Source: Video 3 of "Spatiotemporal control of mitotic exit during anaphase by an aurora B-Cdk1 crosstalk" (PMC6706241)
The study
The authors film living Drosophila, mouse and human cells, and use drugs, mutants and RNAi, to ask how Cyclin B1, Cdk1 and Aurora B relate to the timing of mitotic exit.

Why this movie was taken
It is part of the basic description of Cyclin B1 in human cells; no perturbing treatment is mentioned. The cells are human hTERT-RPE1 carrying Venus on endogenous Cyclin B1 (green); DNA is stained live with SiR-DNA (magenta). The caption follows two cells through mitosis. Left panel: both colours merged. Right panel: one channel in inverted greyscale (darker means more signal), apparently Cyclin B1-Venus, although the caption does not say so. Spinning-disc confocal, 60x objective, 37°C, z-stacks with 1 µm steps, one every 30 s. The printed clock is min:sec and runs from 00:00 to 67:30. No scale is given.

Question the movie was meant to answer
How do the amount and location of endogenous Cyclin B1 change over time in dividing human cells, and how does this relate in time to the state of the chromosomes?

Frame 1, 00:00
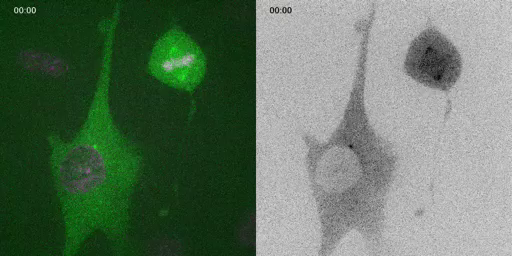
Cyclin B1 is the activating partner of Cdk1, the kinase that drives cells into mitosis and holds them there. Human cells are known to accumulate it through S and G2, keep it mostly cytoplasmic by constant nuclear export, and rush it into the nucleus at late prophase. Once all kinetochores are attached, the spindle checkpoint is silenced, and APC/C-Cdc20 ubiquitinates Cyclin B1 for proteasomal destruction, so that Cdk1 falls and the cell can exit mitosis. Because Venus sits on the endogenous protein, its signal reports natural levels; the movie asks how amount and place track chromosome state.

Three cell cycle states are present. The rounded cell is at or near metaphase: its chromosomes form a compact plate, and Cyclin B1 is abundant throughout the cell, enriched on the spindle and in two foci at its poles, on either side of the plate. The large spread cell is probably in G2 or very early prophase. Its nucleus is intact and largely excludes Cyclin B1, which fills the cytoplasm and marks one bright spot beside the nucleus, most likely the centrosomes still close together. A neighbouring nucleus lies in a cell with almost no Cyclin B1, as expected for G1 or early S, before it builds up.

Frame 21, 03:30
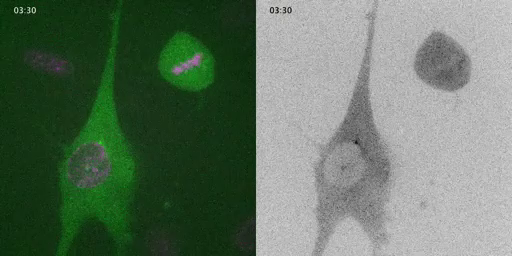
The metaphase cell has begun destroying Cyclin B1 while its sister chromatids are still together. Its poles and spindle weaken gradually, clearly by 02:00, and no longer stand out by 03:00. The chromosome plate starts richer in Cyclin B1 than the cytoplasm beside it, only matches it by 03:00 and is a paler band by 03:30. The whole cell dims at an increasing rate, yet about 70% of its starting level remains as a diffuse pool. The spread cell's cytoplasm keeps its level, so bleaching cannot explain the loss.

This implies that the spindle checkpoint has been satisfied and APC/C-Cdc20 is active. In human RPE1 cells, endogenous Cyclin B1 likewise goes first from chromosomes, spindle and centrosomes, and inhibitors of the proteasome or APC/C prevent this, which favours local degradation over displacement (PMC11445581); this movie alone cannot separate the two. The plate remains single and compact, probably because securin and Cyclin B1-Cdk1 still restrain separase.

The spread cell still excludes Cyclin B1 from its intact nucleus and keeps its centrosomal spot, so it has not entered prometaphase.

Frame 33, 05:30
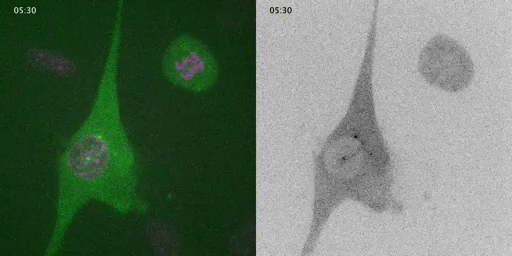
The rounded cell has entered anaphase: separase has evidently cut cohesin, and the spindle is pulling the sister chromatids apart. The plate is still single at 04:30, broadens at 05:00 and is two parallel sets by 05:30. Cyclin B1 falls throughout, with no pause at separation, and is down to somewhat under 40% of its starting level when the sisters part. Separation therefore did not require its complete loss. Some Cdk1 activity may persist, though Venus reports Cyclin B1, not kinase activity.

The spread cell is progressing through prophase. Its nucleus still looks paler than the cytoplasm, but the exclusion is already weakening: nuclear Cyclin B1 rises from about 0.7 of the nearby cytoplasmic level at 03:00 to about 0.85 at 05:30, while the cytoplasm stays level, so slow net import has probably begun. Two further Cyclin B1 foci appear beside the original one. The spot within the nuclear outline, at the end of a fine streak and compact by 05:30, is the better candidate for the second centrosome, lying above or below the nucleus, perhaps in an envelope fold; the weaker outer focus, clear from 04:30, is unidentified. One cell process has also shortened, consistent with the start of mitotic rounding.

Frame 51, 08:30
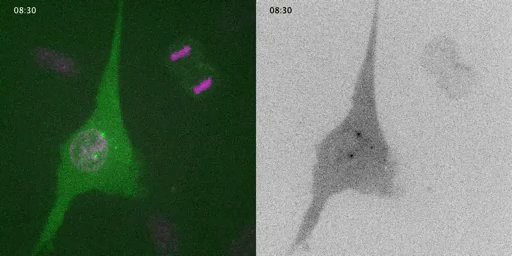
The dividing cell destroys most of its remaining Cyclin B1 during anaphase, and cytokinesis begins as little is left. More than half had already gone before the sisters parted; the level then falls to a third of the starting value at 06:00 and about an eighth by 08:00, with no break at separation. Meanwhile the sisters move far apart, and the cell elongates and indents between them from about 07:30, with a clear furrow by 08:30. What remains is most visible at one side of the furrow, although overlapping membrane there could contribute. Probably APC/C stays active, and falling Cdk1 lets phosphatases release central spindle and RhoA regulators for furrowing; the timing fits this but does not prove it.

The spread cell continues to move Cyclin B1 into its nucleus. Exclusion is lost at about 07:00–08:00, when nuclear and nearby cytoplasmic levels become equal, and by 08:30 the nucleus is slightly ahead, while SiR-DNA still fills a round nuclear outline. A level that passes equality suggests regulated import in late prophase rather than leakage. The spot within the nuclear outline has become compact and about as bright as the original centrosomal one, which supports its being the second centrosome; the weaker outer focus persists.

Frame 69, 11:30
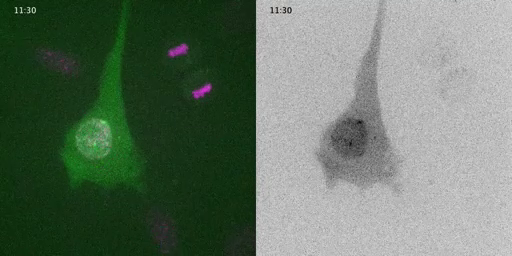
The spread cell is now concentrating Cyclin B1 in its nucleus. Already about 1.2 times the nearby cytoplasm at 08:30, the nuclear level climbs steadily, without a sudden step, to about 1.3–1.4 times at 10:00 and at least 1.5 times at 11:30, within a sharp, round nuclear outline. Leakage through a failing envelope could only equalise the two, so this supports regulated import, with export probably suppressed by Cdk1 and Plk1 phosphorylation. Retention on nuclear binding sites could add to it. The import would bring Cdk1 to chromosomes and lamina just before envelope breakdown, which is not yet evident. Both centrosomes keep their Cyclin B1 and remain at or over the nucleus.

The same cell withdraws its lower process between 08:30 and 10:30, probably as adhesions disassemble for mitotic rounding; the upper process persists.

The dividing cell falls almost to background and its two halves become distinct as the furrow deepens, though final abscission cannot be judged. Its faint residual signal is strongest along the furrow and then along the facing edges of the two daughters. Its chromosomes remain compact, although nearly all Cyclin B1 has gone.

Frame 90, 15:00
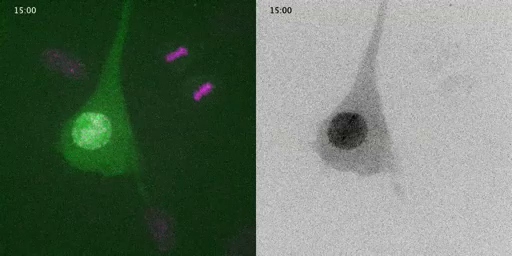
The spread cell is still importing Cyclin B1, so it remains in late prophase with a working nuclear envelope. Nuclear Cyclin B1 climbs steadily to well above the cytoplasmic level, while the cytoplasm and upper process pale. This suggests that the existing pool is being moved inward rather than new protein supplying the rise; bleaching may add to the cytoplasmic loss, but cannot explain the nuclear gain. The sharp, round boundary means the steep difference is still being maintained, and active Cdk1 probably reinforces the import. SiR-DNA remains granular across the nucleus, with no separate chromosomes resolved. The centrosomal foci become hard to distinguish against the nuclear pool, which need not mean they lose Cyclin B1.

The cell's ragged lower margin smooths by about 12:30, leaving a thin strand like a retraction fibre, consistent with continued adhesion loss.

The dividing cell stays near background for Cyclin B1, and its two chromosome sets remain compact and about equally far apart, so their poleward movement is essentially over.

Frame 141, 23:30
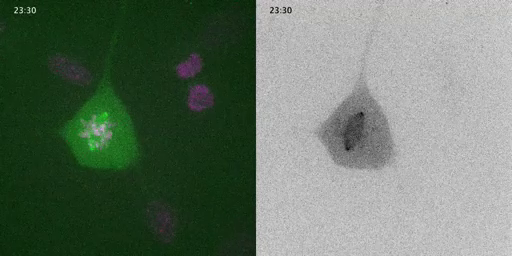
The spread cell has broken down its nuclear envelope and entered prometaphase. At 16:30 it still holds Cyclin B1 in a sharp, round nucleus. By 17:30 that pool is paler and its edge less regular, and by 19:00 much of it has mixed into the darkening cytoplasm, so release rather than destruction explains the nuclear loss. Import thus gave way to envelope failure, and most of the release took about two minutes.

SiR-DNA now resolves condensed chromosome arms. Cyclin B1 marks two centrosomes that move apart, and from 20:30 to 23:30 increasingly fills a spindle between them. Chromosomes remain scattered around it, and Cyclin B1 stays abundant, as expected if unattached kinetochores keep the spindle checkpoint restraining APC/C. The weaker outer focus stays in the cytoplasm, away from both poles. The upper process thins as the cell rounds.

The daughters' chromosomes swell and pale from about 16:00 in one and 17:00 in the other, suggesting decondensation and nuclear reassembly, though rotation adds to their apparent width. The two nuclei also draw closer, probably as the daughters respread, while Cyclin B1 stays near background.

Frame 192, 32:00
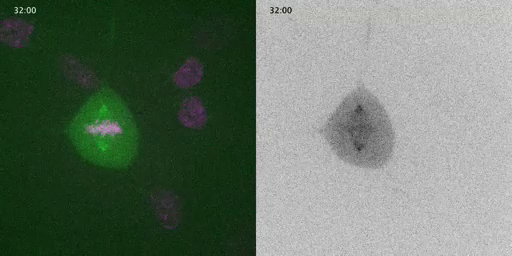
The second cell has gathered its chromosomes from a scattered prometaphase arrangement into a metaphase plate. They form a broad band by 26:00, a narrower plate with an arm still trailing from one end by 29:00, and a compact plate by 32:00. Kinetochore motors and microtubule attachments probably drive this congression. Over the same period the spindle turns until its poles line up with the upper process, perhaps guided by cortical cues from residual adhesions, and the cell's flat lower margin rounds.

Cyclin B1 stays abundant and still marks both poles, so alignment proceeds without the clear loss seen in the first cell. The spindle stands out less than at 23:30 and the cell pales slightly; bleaching, redistribution or early degradation could each contribute. An aligned plate does not by itself prove that every kinetochore has satisfied the checkpoint.

The daughters' nuclei become larger, smoother and paler, which supports continuing decondensation, while Cyclin B1 remains near background, probably because APC/C-Cdh1 prevents its return.

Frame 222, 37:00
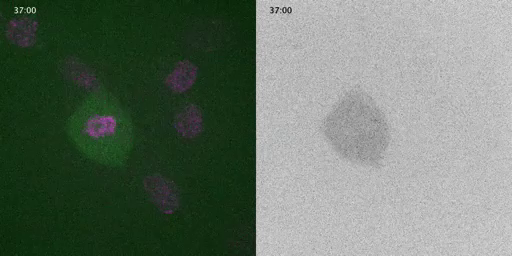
The second cell satisfies its spindle checkpoint, destroys most of its Cyclin B1 and enters anaphase, repeating the first cell's sequence. Cyclin B1 still marks both poles and the spindle at 32:30. These are weaker by 33:30 and barely stand out by 34:30, when the diffuse pool is still substantial, and the excess over the chromosome plate disappears too. From about 32:30–33:00 the decline of the whole cell steepens roughly fivefold, so bleaching is a poor explanation and APC/C-Cdc20-driven proteolysis a good one.

The plate stays single through 36:00, but by 37:00 the chromosomes form two sets with a gap between them, still touching at the ends, so cohesin has probably just been cut. Thus rapid destruction starts some four minutes before the sisters part and leaves a diffuse pool of somewhat under 40% of the 32:00 level at separation, nearly the same fraction as in the first cell. Separase is probably freed only once securin and Cyclin B1 have fallen far enough. From about 34:30 the plate also tilts by some 10 degrees, so the spindle keeps turning past the line of the upper process. The cell has not yet elongated or furrowed.

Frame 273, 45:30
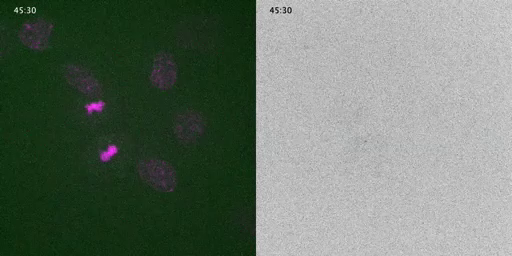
The second cell carries its Cyclin B1 destruction through anaphase to near-completion. The diffuse pool pales to about a fifth of its metaphase level by 38:30, is only a trace at 41:00 and is almost lost in background by 42:30, about five minutes after the sisters parted. As in the first cell, APC/C therefore probably stays active after chromatid separation rather than halting once separase is freed.

Meanwhile the spindle separates the chromatids quickly until about 41:00, and they are nearly as far apart as they will get by 42:30. Chromatin trailing from one set at 38:30 is drawn in without leaving a visible bridge. The slowing marks late anaphase to telophase. The sets become denser and remain compact at 45:30, again placing decondensation minutes after Cyclin B1 loss, probably because phosphatases must still reverse Cdk1 and Aurora B phosphorylation.

The last faint Cyclin B1 still outlines the cell well enough to show cytokinesis: the outline indents between the sets at about 41:30–42:00, and by 43:30–44:00 two separate daughters are visible. Furrowing thus comes four to five minutes after the sisters part, later than in the first cell, and when very little Cyclin B1 remains. Neighbouring interphase cells show no return of Cyclin B1.

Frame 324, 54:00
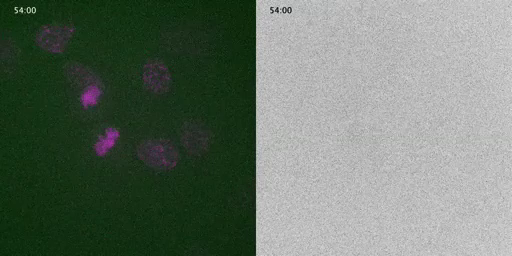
The second cell's daughters are now in telophase and beginning to decondense their chromosomes, with Cyclin B1 already essentially gone. Both chromatid sets are still dense at 46:30, begin to widen and pale by about 48:00–49:30, and are clearly larger and dimmer by 54:00. Similar DNA spread through more volume would produce this, although rotation could add to the apparent width. Phosphatases, probably PP1 and PP2A, are likely reversing Cdk1 and Aurora B phosphorylation and allowing nuclear envelopes to reform and import to resume, but the envelope is not labelled here. The sets remain lobed and much brighter than interphase nuclei, so decondensation is incomplete.

Swelling starts some 11–12 minutes after the sisters part, about the same delay as in the first cell, so this interval looks reproducible and Cyclin B1 loss precedes it by several minutes. The sets stay equally far apart, as expected once anaphase movement has ended. The last haze of Cyclin B1 fades into noise and none returns, consistent with APC/C-Cdh1 activity in early G1.

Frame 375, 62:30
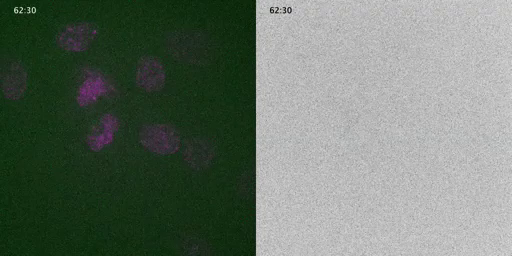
The second cell's daughters are still rebuilding interphase nuclei, and their chromatin continues to decondense slowly, with no sudden step. SiR-DNA spreads over a larger area and pales in both: the daughter farther from the pale interphase nucleus dims clearly, and a cleft opens between its lobes by 61:00, while the other broadens mainly from 59:30. That broadening is partly uncertain because it overlaps the pale nucleus. Rising nuclear import and chromatin dephosphorylation probably drive the swelling, and the lobes may reflect chromosome groups enclosed together that have not yet rounded into a smooth nucleus. Both remain brighter and more irregular than neighbouring nuclei, so recovery is unfinished about 25 minutes after the sisters parted.

Cyclin B1 stays indistinguishable from background throughout, so this reorganisation proceeds without detectable re-accumulation. Continued APC/C-Cdh1 activity and low G1 cyclin B1 transcription would both explain that, though a very small pool would be lost in the noise.

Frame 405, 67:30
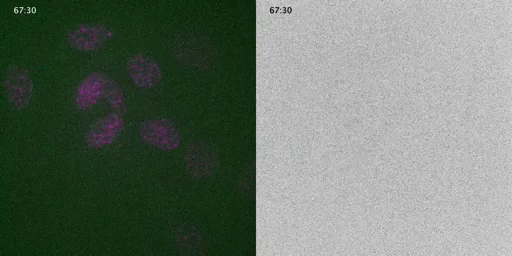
The second cell's daughters come closer to interphase nuclear shape, about 30 minutes after their sister chromatids parted. The nucleus farther from the pale interphase nucleus loses its cleft: its lobes are still distinct at 65:00, but by 66:30–67:30 they form a fuller, smoother oval with paler SiR-DNA. Continued import and chromatin spreading, with lamina assembly, probably round it up, although rotation could hide a cleft. The other daughter's chromatin also looks broader and softer, and both stay brighter than neighbouring nuclei.

The pale chromatin beside that second daughter extends into a crescent reaching toward its sister. It is most likely a neighbour's interphase nucleus bent by the respreading daughters, but where the two overlap, it could be part of the daughter nucleus itself.

Cyclin B1 shows no sustained signal above noise in any cell. In both divisions followed, its loss thus began before sister separation, was nearly complete within minutes after it, and preceded decondensation.

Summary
Cyclin B1 activates Cdk1, so its location and destruction help set when a cell enters and leaves mitosis. The spread cell first kept Cyclin B1 in its cytoplasm and on a centrosome (00:00). Its nuclear level began to rise at about 03:30, equalled the cytoplasm at 07:00–08:00 and was at least 1.5 times higher by 11:30. Its envelope failed at about 17:00–17:30, releasing the pool, and Cyclin B1 then marked the centrosomes and spindle (23:30). Chromosomes formed a compact plate by 32:00 while Cyclin B1 stayed abundant.

Both cells then followed the same exit sequence. The signal on the poles, spindle and plate weakened first (by 02:00–03:30; 32:30–34:30), the diffuse pool fell, and sisters parted at 05:30 and 37:00 with somewhat under 40% of the metaphase level left. The fall continued to near background by about 08:30–11:30 and 42:30. The cells furrowed from about 07:30 and 41:30. Decondensation began later (16:00–17:00; 48:00–49:30), and Cyclin B1 did not visibly return. APC/C-driven proteolysis probably explains the loss, but was not tested.

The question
The movie answers the descriptive question clearly for two cells, but only partly overall. Cyclin B1 is cytoplasmic and centrosomal in G2 or early prophase (00:00), nuclear in late prophase (11:30–16:30), and cell-wide with spindle enrichment in prometaphase and metaphase (23:30, 00:00). Its loss starts on a single metaphase plate: rapid loss begins about four minutes before sisters part in the second cell (32:30–33:00 to 37:00), and is already under way from the start of the movie, at least five minutes before, in the first. It continues through separation without a pause (06:00–08:30; 38:30–42:30) and ends well before decondensation. Levels here are relative, read from display values, and traces may hide in noise. The movie cannot show whether residual Cyclin B1 keeps Cdk1 active or controls exit timing.

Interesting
1. Continued spindle turning. The second cell's spindle turned towards its remaining process by 30:30–32:00, but kept turning the same way: the plate tilted again from 34:30, and the sisters separated about 24 degrees away from the line of the process. Residual adhesion may influence the spindle, but did not fix the division axis here. Confidence in the rotation is high, in any cue low, from one cell. Test: micropatterned substrates, or laser cutting of the process.

2. Prolonged nuclear import. Nuclear Cyclin B1 rose steadily for about 12 minutes (03:30–16:00), mostly within a sharply bounded nucleus, before envelope failure. Import may build towards a local Cdk1 threshold; in other human cells it also depends on envelope tension from chromosome condensation (PMC13434721). I am confident of the accumulation, but not of the cause. Test: a nuclear Cdk1 FRET sensor with an import reporter, plus Cyclin B1 carrying altered export signals.

3. An extra Cyclin B1 focus. A weaker spot stayed apart from both centrosomes from about 04:30 through envelope breakdown to at least 23:00, and never joined a spindle pole. It could be a centriolar satellite, an aggregate or an extra centrosome. Confidence in its identity is low. Test: image with centrin, pericentrin and PCM1 markers.

